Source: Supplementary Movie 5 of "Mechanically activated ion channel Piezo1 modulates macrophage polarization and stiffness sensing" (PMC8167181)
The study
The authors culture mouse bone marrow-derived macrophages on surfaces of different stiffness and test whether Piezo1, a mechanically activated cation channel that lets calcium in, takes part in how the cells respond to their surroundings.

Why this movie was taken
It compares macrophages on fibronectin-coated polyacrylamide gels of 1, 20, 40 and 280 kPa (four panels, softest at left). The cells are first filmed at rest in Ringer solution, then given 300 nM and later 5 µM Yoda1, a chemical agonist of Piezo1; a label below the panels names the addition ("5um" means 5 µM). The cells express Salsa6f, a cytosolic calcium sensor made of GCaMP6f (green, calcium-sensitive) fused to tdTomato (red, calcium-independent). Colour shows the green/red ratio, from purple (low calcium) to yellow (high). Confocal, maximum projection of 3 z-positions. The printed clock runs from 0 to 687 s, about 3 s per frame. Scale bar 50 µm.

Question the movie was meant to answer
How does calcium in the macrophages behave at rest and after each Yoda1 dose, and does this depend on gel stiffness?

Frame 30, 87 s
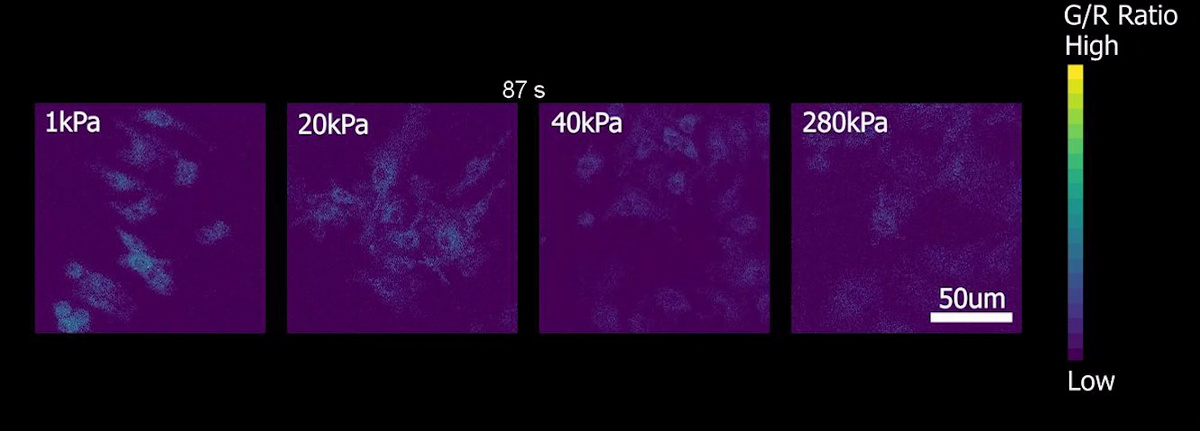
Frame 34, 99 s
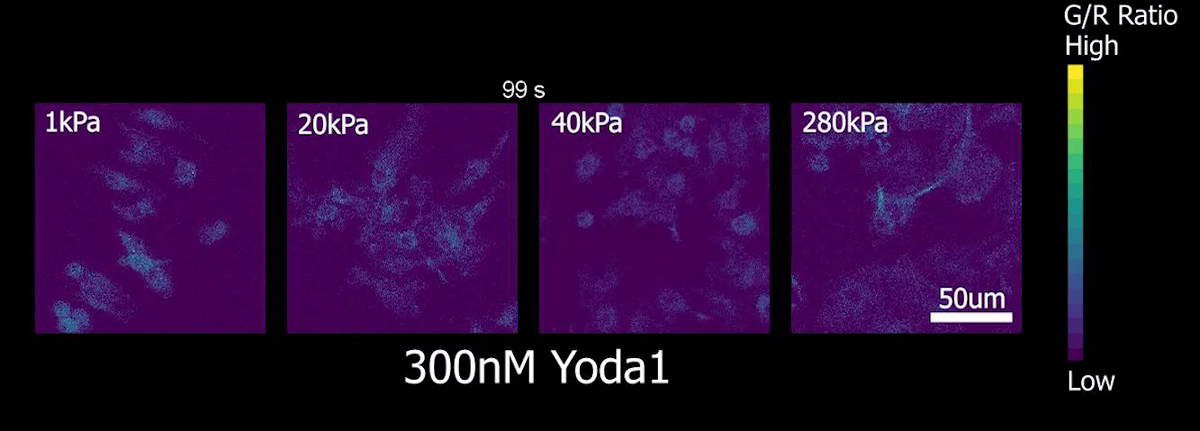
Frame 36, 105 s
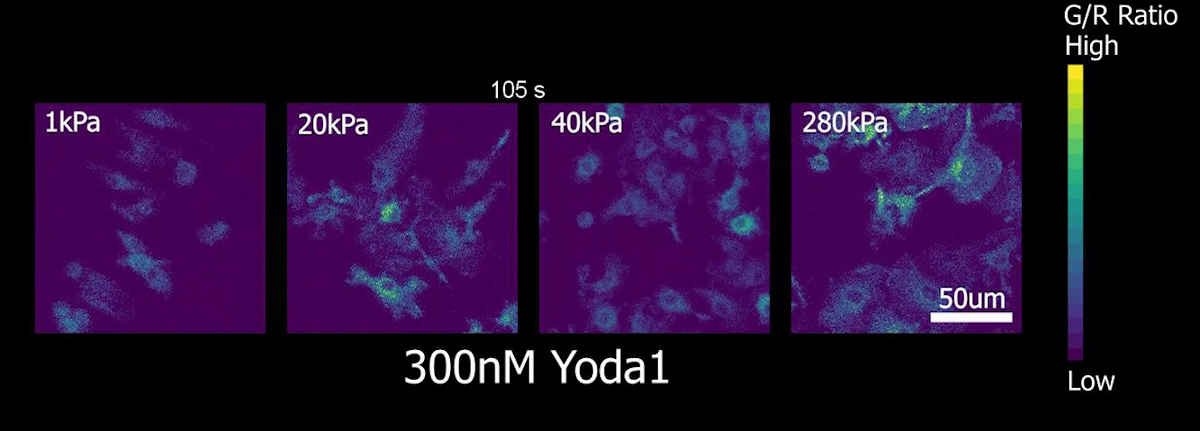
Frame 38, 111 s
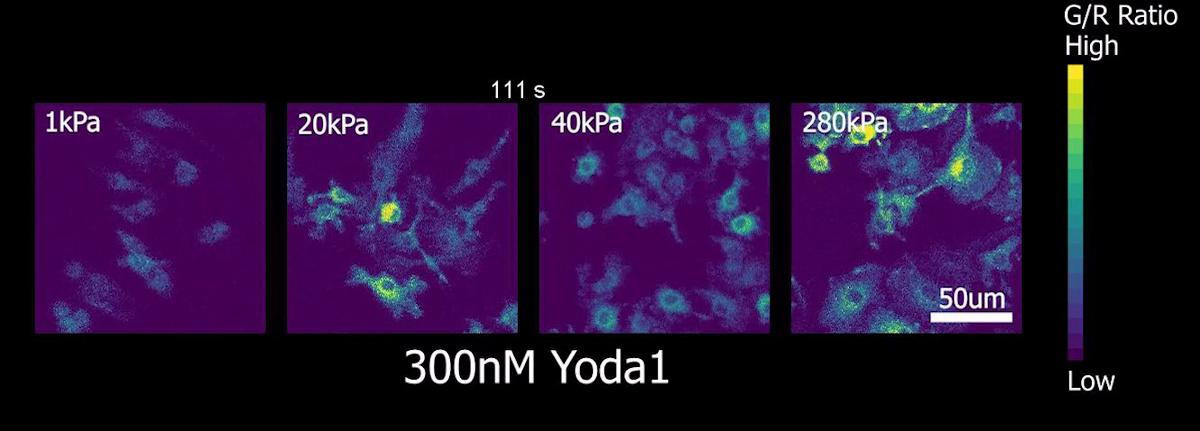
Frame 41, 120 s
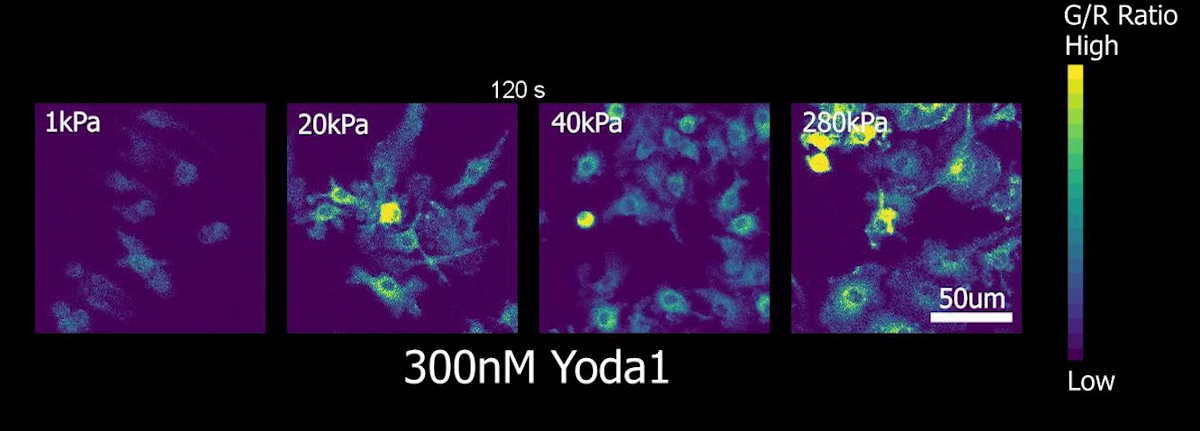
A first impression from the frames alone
The only clear resting spiker becomes its gel's strongest and most repetitive Yoda1 responder. Seen: the small round 40 kPa cell with the weak transient at about 36 to 66 s sits where the cell that nears the display maximum at 117 to 120 s later sits. That cell also re-fires near 255, 279 and 309 s and is the first on its gel to climb at 5 µM (390 to 396 s). The notes describe these events separately. Inference: resting firing may mark a cell with more Piezo1, higher membrane tension or a more excitable ER, so spontaneous activity could predict agonist sensitivity. This is one cell, and a small round cell also fills quickly.

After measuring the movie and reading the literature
One round cell spikes before and after Yoda1
A small round macrophage that flashed with calcium before any drug was also its gel's brightest cell after Yoda1, but it was slower than most of its neighbours at the low dose, and a second cell that flashed at rest on another gel was not its gel's strongest responder.

A small round macrophage on the 40 kPa gel flashed with calcium before any agonist and later gave the brightest Yoda1 response on its gel. The first reader asked whether resting activity predicts sensitivity. I converted the colours back to numbers and followed 82 segmented cells.

The tests that would decide it are missing: the movie has no tdTomato channel, thickness or Piezo1 level, and only two of the 82 cells spike clearly at rest.

What is seen holds. It is the same cell. Its resting signal rises to 2.4 times its median, while none of the other 24 exceeds 1.22. It has the top peak of 25 at 300 nM and is first and largest at 5 µM.

Two parts fail. At 300 nM it is slow: 15 of 24 neighbours reach half of their own peak earlier and two later. By count it is not unusually repetitive: three peaks, where others have one to four. Its absolute swing is the largest, but divided by its own level it ranks 4th or 14th, depending on the method.

The movie holds a second clear resting spiker, on 20 kPa at 63 s. It ranks 5th of 22 at 300 nM and 17th at 5 µM, although by its brightest pixels it is second, and it rises earlier than 15 of 21 neighbours. So 1 of 2 spikers is its gel's top responder. On the other three gels the top cell had no clear resting spike. Among the remaining cells, small resting fluctuations do not go with larger peaks, here or in Movie 1, where 0 of 90 control segments spiked clearly.

Resting events are ordinary in these cells and persist after Piezo1 knockdown, so one event does not reveal Piezo1. My reading, an inference, is coincidence: a common event fell in a round cell that reads high on a clipped display. Shape supports this on 40 kPa only, where rounder cells peak higher even without the spiker (p 0.04, n 24); on the other three gels it does not.

Against me, both spikers have the largest absolute later swing on their gels, and a weak link between resting and later fluctuation remains in this movie (p 0.054 without the spikers) but not in Movie 1. A more excitable calcium store is therefore possible, and untested. A shared cause for spontaneous and evoked calcium is known in neutrophil-like cells. The paper plots resting and Yoda1 peaks separately and does not pair them by cell. With two cells this is only a lead.

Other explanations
(A) More Piezo1 in the spiker (about 10%). For: top peak at both doses, first at 5 µM. Against: 15 of 24 neighbours reach half-peak earlier at 300 nM; resting events still occur after Piezo1 knockdown (Fig. 2g-h), so an event does not by itself report Piezo1. Untested: Piezo1 level.
(B) A more excitable calcium store (about 20%). For: late steep upstroke (43, 99, 140 at 111, 114, 117 s); both spikers (2 of 2) have the largest absolute later swing of their gel, by whole-cell mean and by brightest pixels. Against: divided by level, the ranks are 4 and 3 or 14 and 3; in Movie 1 resting and later fluctuation are unrelated once area is controlled (0.04, p 0.71, n 90); chosen after looking. Untested: store release.
(C) Stressed or loosely attached cell (about 7%). For: round shape, long elevation. Against: it returns low, rank 23 of 25 after 600 s. Not excluded.
(D) Focus, splice or scaling artefact making the resting event (about 3%): one cell changes and its outline is stable. Clipping and scaling do affect peak ranks.

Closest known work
Nearest: PMC12354650 (opened in passages). HL60 neutrophil-like cells lacking PLCγ2 have less spontaneous oscillation and a smaller chemoattractant calcium response. Same: spontaneous and evoked calcium share a determinant. Differs: genotypes compared, not single cells paired; GPCR agonist, no Piezo1. Left as new: only a lead from 2 cells that resting events go with large later swings under Yoda1.
PMC8167181 (opened; source): resting events and variable Yoda1 peaks in the same cell type, not paired by cell.
PMC5199124 (opened in passages): ATP calcium responses fall into pre-existing cell states, set mostly by IP3R response and not by cell size. Differs: ATP, other cell type; baseline spikes not used as predictor in the passages read.
PMC5747524 (opened in passages): Salsa6f T cells respond to solution exchange and 15 µM Yoda1; no such pairing in the passages read.
PMC13206805 and PMC4387530 (opened; searched words gave no match): no claim made from them.

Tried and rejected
First frame above twice baseline: dropped, dim cells cross at once. Raw correlation of resting excursion with later peak count (pooled p 0.003, n 69): small cells are noisier in both windows, so redone with split-half pixel covariance: pooled rho 0.33, 0.25 after area (p 0.026, n 82), 0.22 without spikers (p 0.054, n 79), 0.04 in Movie 1 siControl. This weak positive trend counts against pure coincidence. Area as predictor of peak: significant on 0 of 4 gels. My earlier claim that compact cells often read highest was too wide: now limited to 40 kPa. Solidity also tracks peak there (rho 0.74) but may reflect how fragments were cut. The 'three roundest' lines of a check repeat the top cell's rank by a coding slip and are not used. Segments are not always whole cells (20 kPa 3 and 4 correlate, r 0.56).

